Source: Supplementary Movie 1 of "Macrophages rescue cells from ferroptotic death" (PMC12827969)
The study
The authors treat human cancer cell lines with drugs that induce ferroptosis, a cell death pathway driven by iron-dependent lipid peroxidation, then culture them alone or with macrophages and test whether macrophages affect what happens to them.

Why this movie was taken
It shows BeWo cells (human choriocarcinoma line) treated with RSL3, an inhibitor of the enzyme GPX4; the caption names no macrophages, and Movie 2 is the version with macrophages. In the paper's standard protocol, RSL3 (usually 500 nM) is given for 1 h and washed off, and time 0 follows the wash; this is not stated for this movie specifically. Single panel, time-lapse on a confocal microscope, a grey transmitted-light-type image with a red overlay. What the red reports is not stated for this movie; in other experiments the macrophages carry a far-red CellTrace dye, so do not assume cell type from colour. Printed clock 0.0 to 22.0 hours; scale bar 100 µm.

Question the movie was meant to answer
What happens to the shape, surface and integrity of BeWo cells over about a day after RSL3 treatment, and when?

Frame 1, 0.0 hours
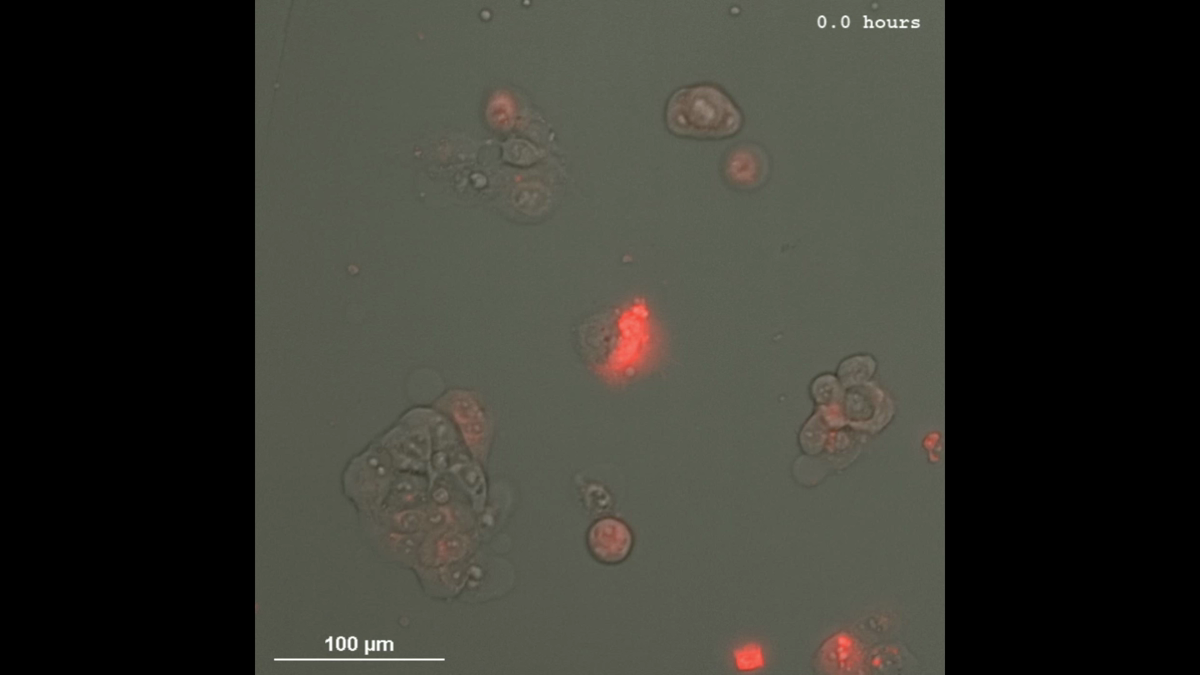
BeWo cells are trophoblast-derived choriocarcinoma cells that grow as cohesive epithelial islands and are known to fuse into multinucleated syncytia under some stimuli. Like other cells, they rely on GPX4, which uses glutathione to reduce lipid hydroperoxides in their membranes. RSL3 blocks GPX4, so iron-driven peroxidation can spread through polyunsaturated phospholipids. In other ferroptosis models, the damaged membrane becomes leaky, and ions and water enter until the cell swells and ruptures. The movie asks when that damage shows at the surface, and whether every cell succumbs.

At 0.0 hours the population is already mixed. The largest island still holds together, with nuclei and cell borders visible, but pale, smooth, nearly empty balloons bulge from its margin, and the small cluster has one too. These look like membrane lifted off by fluid, so swelling has probably begun in some cells, although a single frame cannot show when they formed or whether those cells have lost integrity. Some single cells are round, and a looser group looks thin and granular with indistinct edges, possibly already damaged. The overlay signal varies greatly, from faint in many cells to intense in one side of an isolated spread cell. Its reporter is unstated, so I cannot read it as death, lipid oxidation or cell identity.

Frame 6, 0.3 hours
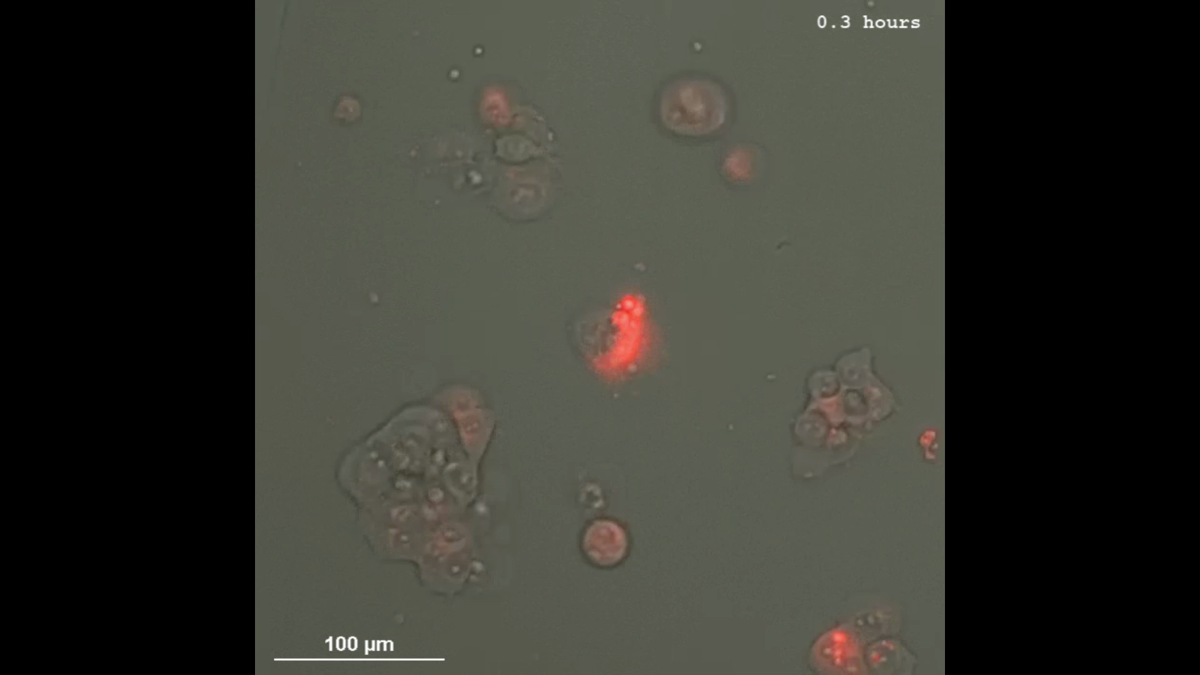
Over these first 20 minutes or so, no cell clearly ruptures, and the cells respond differently. In the small cluster, the uppermost cell and the outer edge become angular and pointed, and a broad, thin extension lies where the balloon bulged. The faintly labelled cell at the island's edge also becomes more angular. Reattachment and actin-driven spreading would probably produce this, whereas a ruptured cell could not easily rebuild an edge. Recovery from handling or the drug wash is one explanation, though passive collapse of the balloon is possible.

Other cells are taking up water. The single round labelled cell widens from about 25 to 27 µm while its rim stays sharp, so focus does not explain it. The large solitary cell loses its tapered outline and becomes round with a broad pale rim, probably swelling too, although it is blurred. The balloons on the island's outer margin stay in the same places, only fainter because focus has shifted; the one at its tip can no longer be made out. Swelling therefore continues in parts of the culture while the cluster reshapes, and at most the cluster's balloon was a reversible bleb. The intensely labelled cell persists, with more distinct vesicle-like bodies at one end.

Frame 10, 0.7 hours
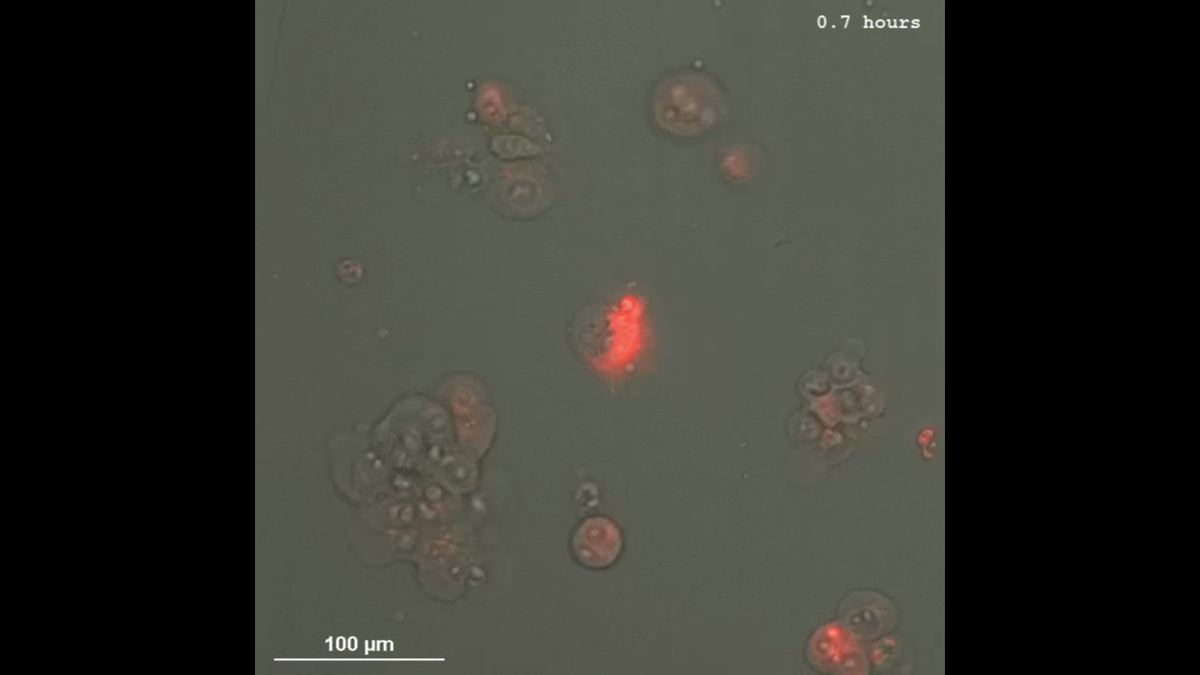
Swelling and blebbing now affect several groups at once, so the apparent recovery at 0.3 hours was at most brief. The small cluster's cells lose their angular edges and round up individually, with pale lobes protruding at opposite ends. New pale, smooth lobes also extend from several sides of the large island. In the bottom group one cell rounds up with a clear, wide rim, while its neighbour loses the firm edge it had at 0.3 hours. The single round labelled cell has grown to about 29 µm across, and the large solitary cell's outline dissolves into a wide, pale halo around its granular centre.

Fluid entering faster than the cells can expel it, with membrane detaching from a weakened actin cortex, would explain clear lobes without organelles. Rounding and a swelling bleb before the membrane breaks down are described in other RSL3-treated cells (PMC8167089), so this fits leakage after lipid peroxidation without proving it. Most lobes are still bounded, so rupture is not yet general.

The loose upper group hardly changes: one narrow cell becomes more spindle-shaped, and its broad neighbour keeps a visible nucleus. The intensely labelled cell keeps its overall form.

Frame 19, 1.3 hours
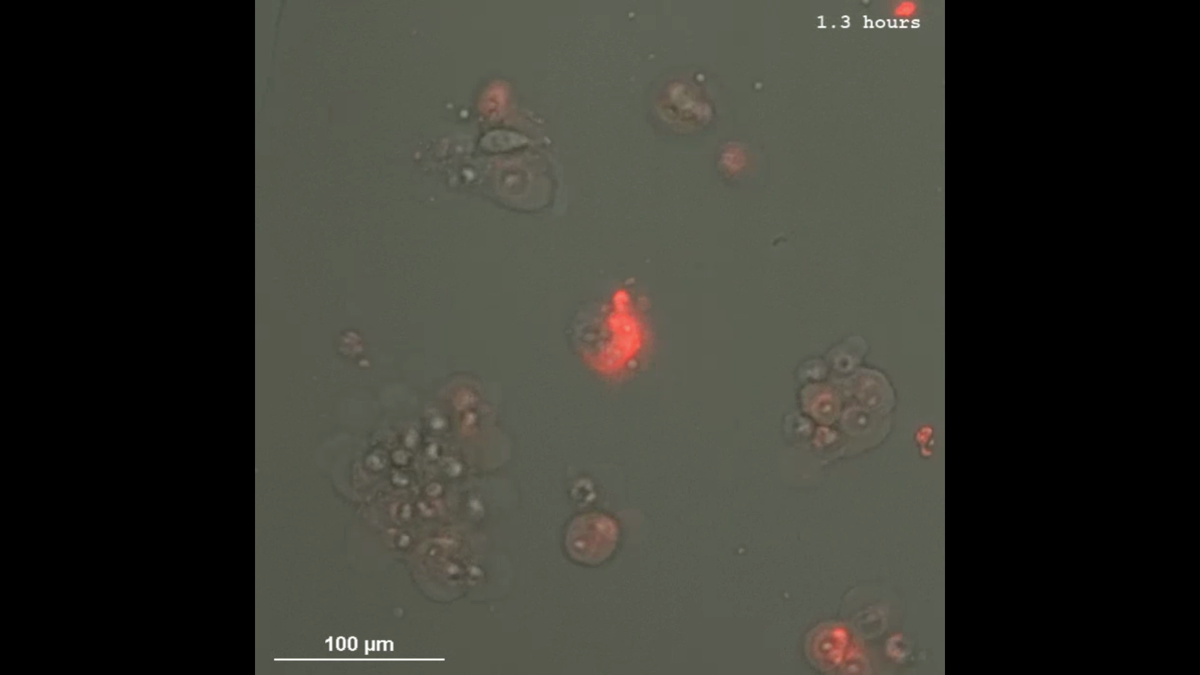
Much of the large island and the large solitary cell now give way, probably because their membranes stop holding back ions and water. At 0.7 hours the island's upper cells still shared sharp, smooth borders. By 1.0 hours the borders are gone, leaving compact, separate nucleus-like bodies among faint balloons; cells lower in the island still look broad, and more of them become compact by 1.3 hours. The labelled cell at the island's edge loses its outline and about a quarter of its signal as a pale balloon spreads beside it, consistent with leakage. In the same 20 minutes the solitary cell shrinks from a haloed round body to an irregular, granular remnant. Ferroptosis can pass between neighbouring cells, even across small gaps (PMC11639682), but similar drug exposure could also synchronise them, and the solitary cell touches no island.

Other cells lag. A bottom-group cell's balloon fades at its rim. The single round labelled cell pushes out a faintly labelled bleb and reaches about 32 µm across, still bounded; its signal thins as it swells, as dilution would produce. Three or so cells in the small cluster come under one smooth outline, through swelling or renewed adhesion; fusion cannot be claimed. In the loose group, the narrow cell becomes a smooth spindle and its neighbour broadens, so both are probably alive.

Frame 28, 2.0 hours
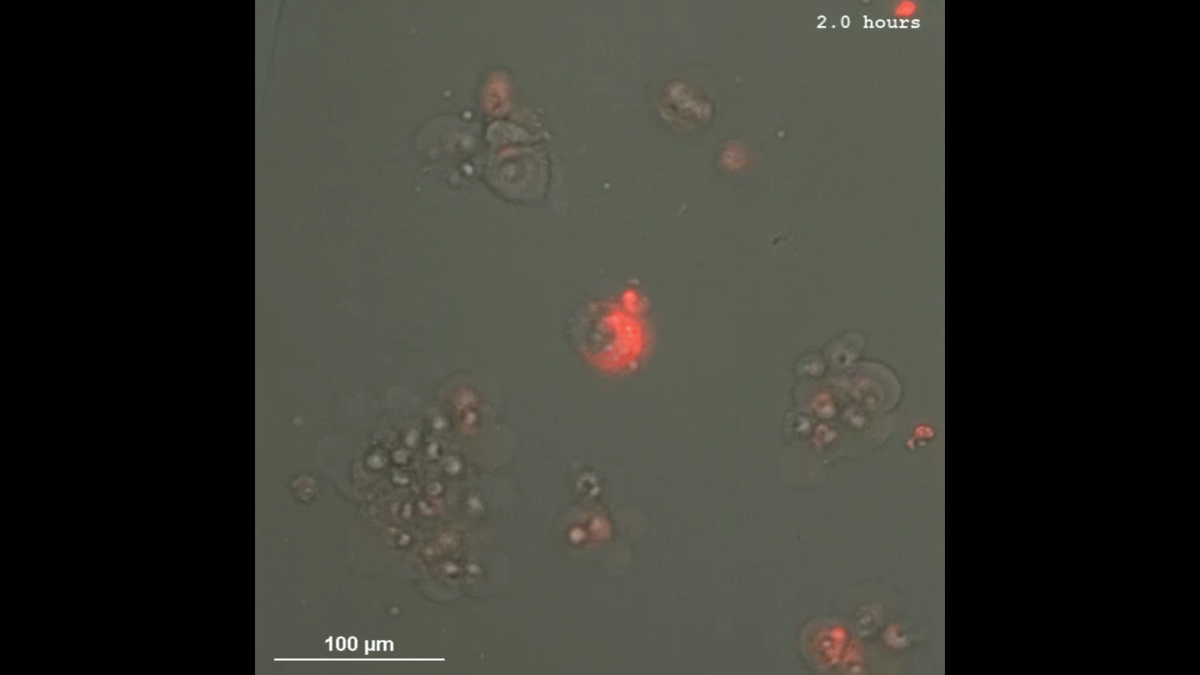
Membrane failure now reaches cells that were still bounded at 1.3 hours, and each fails abruptly. The single round labelled cell had widened from about 25 to 32 µm, roughly doubling its volume if it is a sphere, and it keeps a rim until shortly before 1.7 hours. It then loses the rim within one 20-minute step, leaving two compact bodies, perhaps two nuclei or a nucleus and condensed cytoplasm, beside a barely visible balloon. Part of its signal goes, as expected if soluble contents escape, but most stays on the compact bodies, so much of this label is probably bound and survives rupture. In the same window the small cluster loses its sharp inner borders; its nuclei become small and dense while a clear balloon widens at its outer side. That favours swelling over renewed adhesion for the smooth outline it had earlier.

The large island changes little: its upper cells have probably finished dying, while one lower cell still has a broad, uncondensed nucleus. In the loose group, the spindle cell broadens against its neighbour and both keep clear edges, consistent with living, spreading cells, yet a pale lobe swells from the cells beside them. The intensely labelled cell persists, becoming rounder as its bright knob shifts.

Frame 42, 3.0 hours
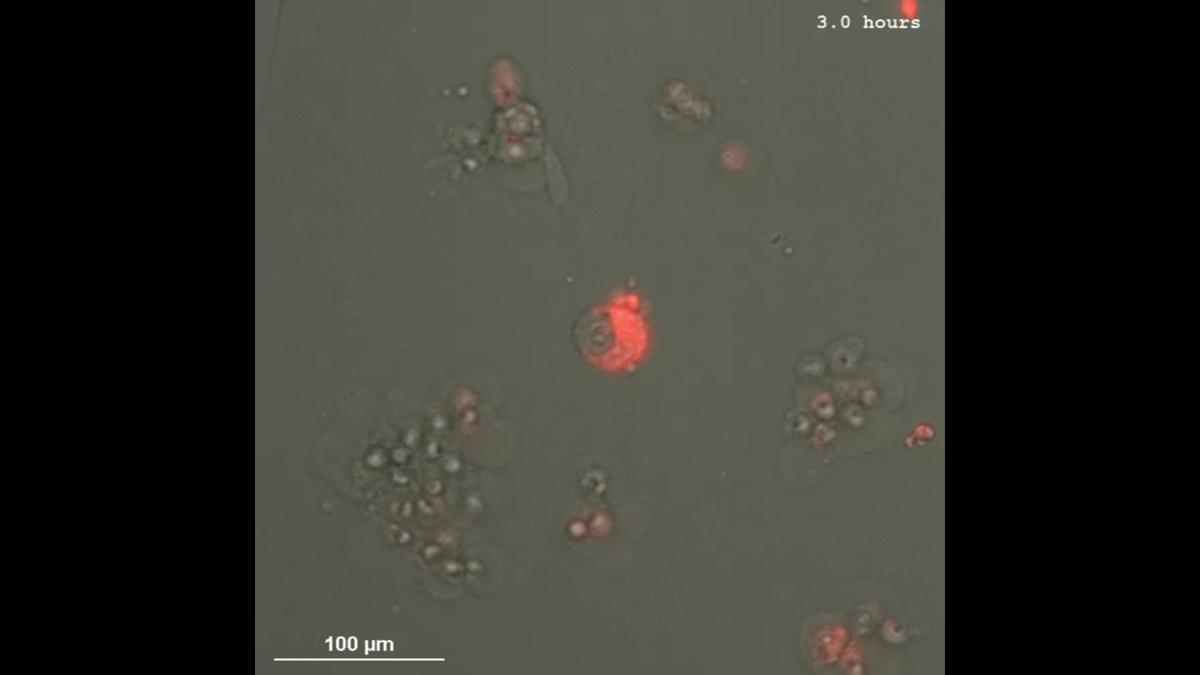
The two broad cells in the loose group now fail, so RSL3-treated cells that looked alive at 2.0 hours were delayed, not spared. At 2.3 hours the lower cell still has a large, clear nucleus and a firm outline, although the pale lobe on the cells beside it has already vanished. By 2.7 hours the nucleus has become a small, bright, compact body at one end of an empty-looking balloon, whose edge has nearly faded by 3.0 hours. Its upper neighbour also becomes compact and granular. Water entry followed by loss of cytoplasm through a leaky membrane would explain this sequence, and the broadening I called healthy spreading may partly have been early swelling. A smooth, blade-like lobe beside them lengthens and stays bounded.

In the large island, the lower cell that still had a broad nucleus condenses by 2.3 hours, so this group took more than an hour longer than its upper cells to finish. The small cluster's outer balloon also fades.

The intensely labelled cell gains a crisper, rounder outline, which argues against gross rupture; its retained signal adds little, since the round labelled cell kept most of its signal after rupturing. Its signal-poor round region is probably the nucleus, though a vacuole or an enclosed cell is possible.

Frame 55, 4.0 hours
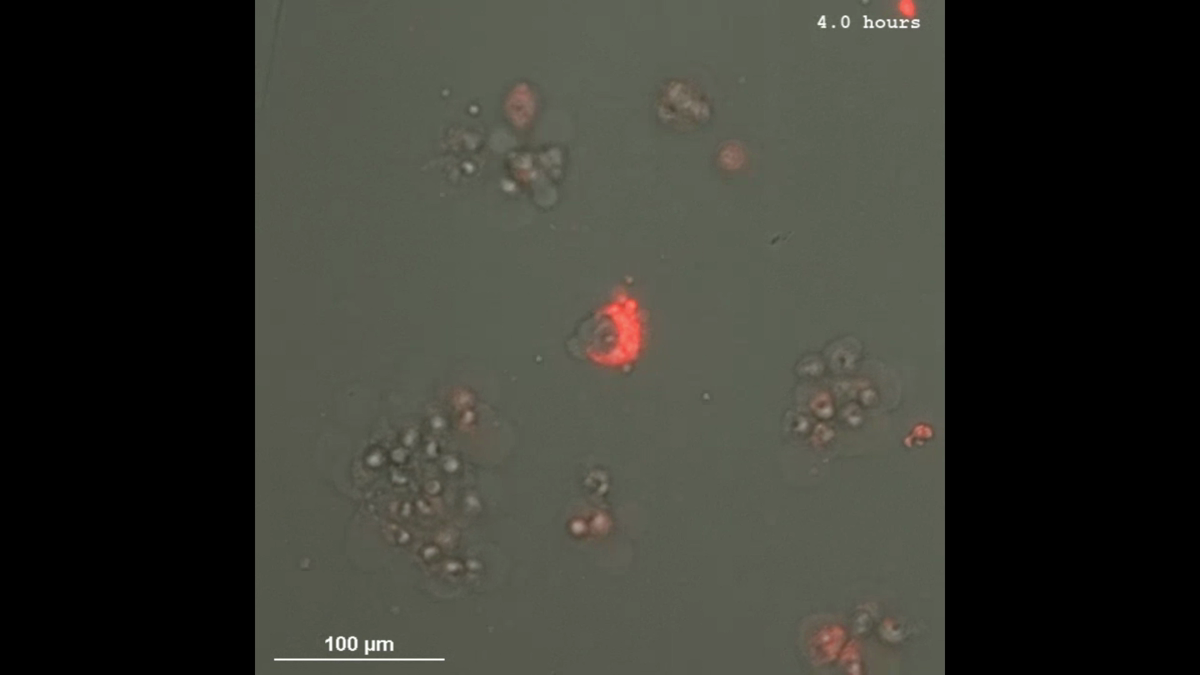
The loose group is still dying, and its membranes keep ballooning after the cells have become compact. By 3.3 hours the compact bodies have drawn together and shifted, carrying the labelled oval cell with them. By 3.7 hours smooth, pale lobes bulge from both sides, and one is larger and fainter by 4.0 hours. The blade-like lobe shortens into a round balloon, as a fluid-filled sac would once anchorage or cytoskeletal support is lost. These bounded lobes suggest that I placed membrane failure too early for at least some of these cells at 3.0 hours. The oval cell then parts from the group but keeps its signal and outline, probably through loosened adhesion.

The intensely labelled cell stays round until about 3.7 hours, then pushes out an irregular, signal-poor lobe beside its presumed nucleus. This could be a bleb or an actin-driven protrusion; the retained signal argues against rupture, unless the label is bound inside. The large island and small cluster barely change, consistent with finished death.

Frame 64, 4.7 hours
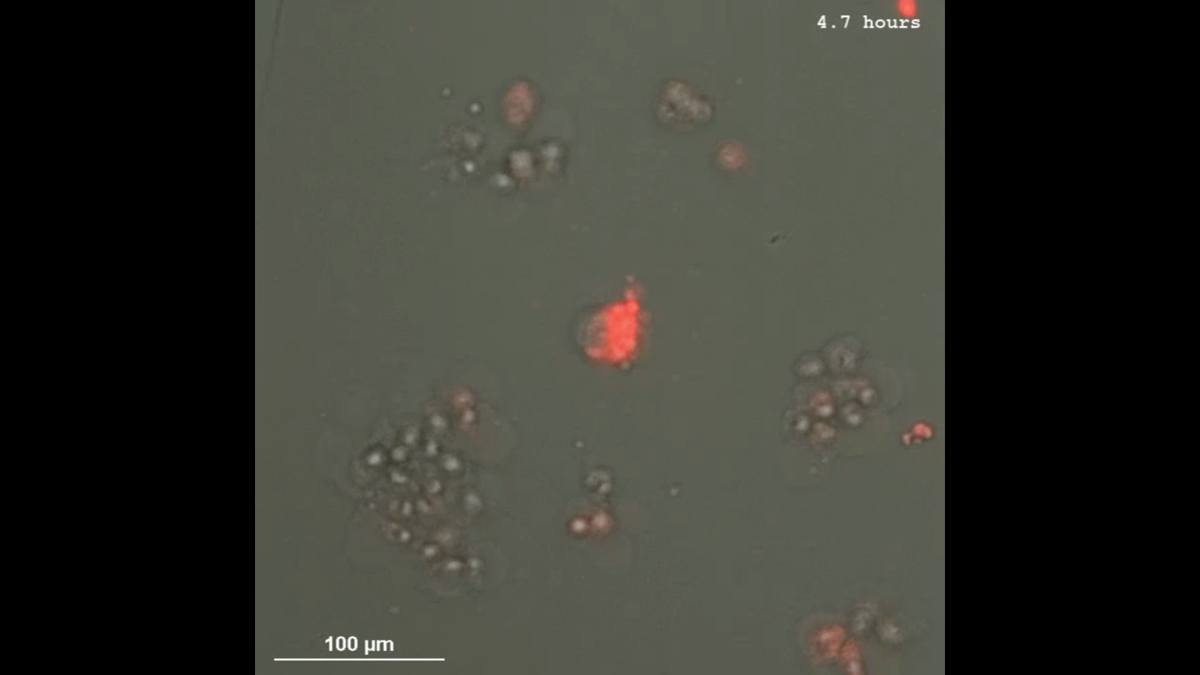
The loose group's ballooned cells lose their last bounded compartments. The smooth lobe on the lower side widens and pales by 4.3 hours, and by 4.7 hours it is gone, as is the one facing the labelled oval cell. Only compact remnants, probably condensed nuclei and residual cytoplasm, and a very faint balloon remain. Lobes that expand and then vanish within 20 to 40 minutes fit fluid-filled membrane finally rupturing or emptying, although slightly softer focus at 4.7 hours may hide a thin remaining edge. The oval cell stays intact in outline.

The intensely labelled cell behaves differently. Its irregular lobe is withdrawn into a smooth edge by 4.3 hours, which favours a reversible, actin-driven protrusion or bleb over progressive swelling. By 4.7 hours the body is more compact, its label covers part of the presumed nucleus, and its knob forms a short stalk. Contraction or rotation would explain this, and the retained signal still gives no sign of rupture. The large island and small cluster are essentially unchanged.

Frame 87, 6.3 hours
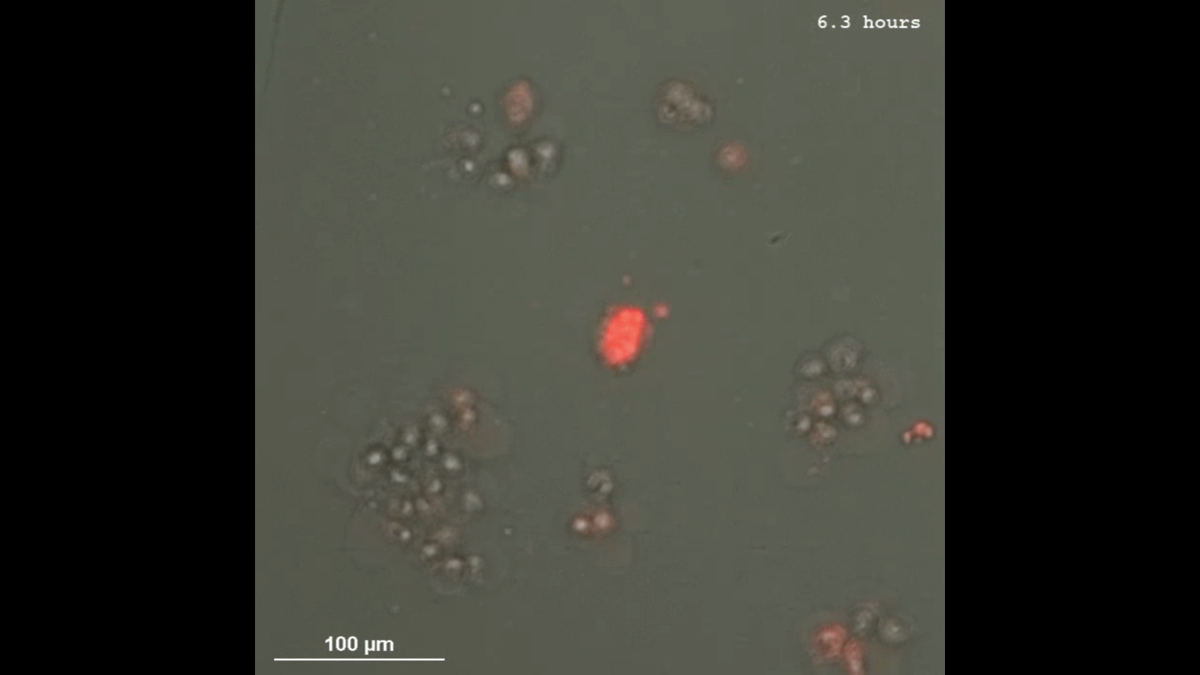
The intensely labelled cell, the last clearly active one, now condenses and has probably stopped maintaining itself. Its signal-poor side disappears between 4.7 and 5.0 hours, leaving a compact, almost uniformly labelled body that shrinks only slightly afterward. The knob's connection thins and breaks by about 5.7 hours, and the freed bead lies clear of the cell by 6.3 hours. Membrane failure followed by collapse around bound label would fit this, as would apoptosis-like shrinkage or contraction of a living cell. A barely visible pale patch lies where the signal-poor side had been, possibly a small balloon, but it is at the limit of detection and no large balloon accompanies the collapse.

A small, intensely labelled body that had rested at the edge of the field since about 1.0 hours sets off after 5.0 hours. It covers roughly 90 µm in the next hour, hugging the field edge, and slips out of view by 6.3 hours while the cells around it stay put. It could be a motile cell, but a detached cell carried by fluid is as likely, because small unlabelled particles drift at similar speeds.

The islands, small cluster and loose group barely change, so their remnants persist without visible clearance or recovery.

